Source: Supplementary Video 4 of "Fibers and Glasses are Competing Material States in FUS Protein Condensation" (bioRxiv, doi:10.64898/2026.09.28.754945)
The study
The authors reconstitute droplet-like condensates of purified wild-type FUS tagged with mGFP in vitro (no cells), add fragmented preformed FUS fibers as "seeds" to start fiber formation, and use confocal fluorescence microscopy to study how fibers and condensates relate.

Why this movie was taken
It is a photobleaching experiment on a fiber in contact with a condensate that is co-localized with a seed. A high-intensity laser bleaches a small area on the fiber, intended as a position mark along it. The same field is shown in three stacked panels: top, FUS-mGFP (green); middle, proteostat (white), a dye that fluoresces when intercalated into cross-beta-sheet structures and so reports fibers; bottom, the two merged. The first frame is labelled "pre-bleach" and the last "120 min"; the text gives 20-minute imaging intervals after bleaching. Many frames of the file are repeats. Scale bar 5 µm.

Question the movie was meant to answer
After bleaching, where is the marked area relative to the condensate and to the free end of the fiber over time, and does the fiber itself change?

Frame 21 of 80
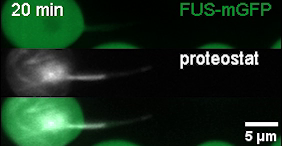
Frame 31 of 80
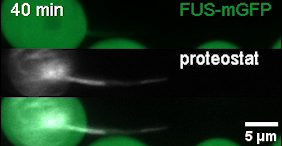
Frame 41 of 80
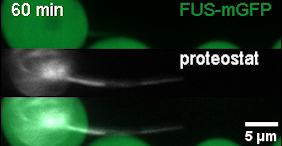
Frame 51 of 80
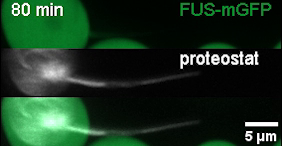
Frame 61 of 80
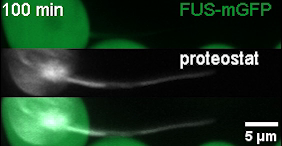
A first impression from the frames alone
Bleached shaft and never-bleached new shaft brighten together with proteostat, as if the fiber thickens behind a thin leading tip. Seen: proteostat in the mark rises from about a sixth to about 40% of the unbleached base, and the oldest new segment reaches about half, while the base changes little and the mark's edge stays sharp. Inference: dye exchange explains the mark but not readily the new segment. Lateral addition or trailing filaments joining a few leaders would explain both. Growth would then have two modes, fast elongation and slow thickening. The stable base suggests that thickening saturates with age. Slow dye uptake and focus are alternatives.

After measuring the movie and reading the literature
FUS fibers keep brightening behind the growing tip
In one bleached fiber, and in six of six fibers traced around one bead, the stretch left behind by the growing tip became about 1.5 to 4 times brighter, which suggests, but does not prove, that protein joins the shaft as well as the tip.

A FUS fiber growing out of a condensate was bleached near its end to make a position mark. The paper used the mark to show that the fiber lengthens at its free tip. The first reader noticed that the mark and the newly grown shaft both brighten afterwards.

The brightening is real in this one fiber. The stretch just past the mark goes from 81 to 259 units between 20 and 120 min, and two further positions also rise, while the unbleached base changes by 10%. The mark climbs from 29-51 to about 245-250. Because the fiber was tapered beforehand, the fair reference is the mark's own earlier value: its middle returns to 100%. 'Permanently dark' is too strong, though the mark's edge does not move and the tip-growth conclusion stands.

The cause is untested: there is no dye control without free FUS, no second-colour FUS, no z-stack and no EM. Proteostat alone cannot decide, because slow dye binding could brighten both zones, contrary to the first reader. FUS's own label helps. On the never-bleached shaft the mGFP ridge rises clearly in two of three windows and weakly in the third, against -0.9 to 0.3 before the tip arrives. It is faint, and it lags: at 60 min mGFP is 23% of its final value and proteostat 72%, so they are not proportional. A second movie agrees. Around one FUS-coated bead, imaged in FUS-mGFP with no proteostat in the protocol, six of six traced fibers brighten about 1.5- to 4-fold behind the tip, and width grows in five of five measured, although merging neighbours may contribute. Video 1 is consistent. I put protein addition behind the tip at about 0.7 for the new shaft. In the mark, dye replacement probably contributes too.

The finer claims fail or stay open. The fiber does not follow one maturation curve: before bleaching, shaft at the same distance from the tip was about twice as bright. Apparent width does not grow in this movie. Brightness contours keep similar speeds on three of five bead fibers but fan on two, and the brightest level lags here, so side addition and trailing filaments are not separated.

The source paper neither mentions nor plots this, although Fig. 2d displays it. The nearest paper opened reports thickening of radial filaments in hnRNPA1 starbursts and likens it to FUS; lateral amyloid growth is also known. What is left as new is the measurement at fixed points along marked FUS fibers. Adding second-colour FUS mid-growth would test it.

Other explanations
1. Slow proteostat binding or exchange (0.2 as sole cause for the new shaft; about 0.5 as a large part of the mark's recovery). For: the mid-mark returns to its own pre-bleach level; one slow binding rate would brighten both zones, contrary to the first reader; proteostat rises ahead of mGFP. Against: mGFP rises too, and the mGFP-only movie repeats it.
2. Focus or z drift (0.1). For: the 0-min frame is in another plane and the fiber bends; the neighbouring condensate's outline varies slightly; one plane only. Against: width constant, brightening ordered by age along the fiber.
3. Display rescaling (0.02). Against: base +10%, seed +8%.
4. Trailing filaments or a second fiber zipping on (0.5 as the mechanism within the best explanation). For: faint second strand at 0 min; merging in Video 3; fanning contours on 2 of 5 fibers and the lagging high level here.
5. Brighter dye on bundling (unquenching, as for ThT in PMC13204526; 0.1). Against: mGFP rises.
6. One universal maturation curve saturating at the base level: not supported. At equal distance from the tip the pre-bleach shaft was about twice as bright (22 px: 347 versus 152; 42 px: 519 versus 180).

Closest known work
Nearest: PMC13113973 (opened): hnRNPA1 prion-like-domain starbursts show 'thickening and elongation of radial filaments', said to resemble FUS (Patel 2015, not opened). Same: related protein, radial fibers that lengthen and thicken. Left as new: a fixed mark on one FUS fiber, and brightness at fixed points measured against time since the tip passed, in two labels.
PMC13204526 (opened): lysozyme fibrils bundle and ThT brightens by unquenching; a dye rival in bulk.
PMC10183042 (opened): FUS nanofibrils associate laterally by AFM; not followed along a growing fiber.
PMC12912973 (opened): RolA rodlets, elongation promoted by a neighbouring rodlet; candidate mechanism.
PMC2951901 (opened): lithostathine protofibrils zip together and one elongates on a bundle, at nm scale.
PMC10288637 (title and opening only): secondary nucleation along Abeta42 fibrils.

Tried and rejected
MGFP recovery in the mark: unusable, glare. Laterally shifted mGFP null: overlaps the fiber shoulder, so replaced by pre-arrival windows. Saturating fits: time constants 84-110 min for new shaft and mid-mark but poorly constrained, not used. One maturation curve: not supported. Contour speeds as a test of mechanism: inconclusive. Width growth in this movie: none. Display gain: rejected. Columns past x=178 at 20 min are caption text, discarded.

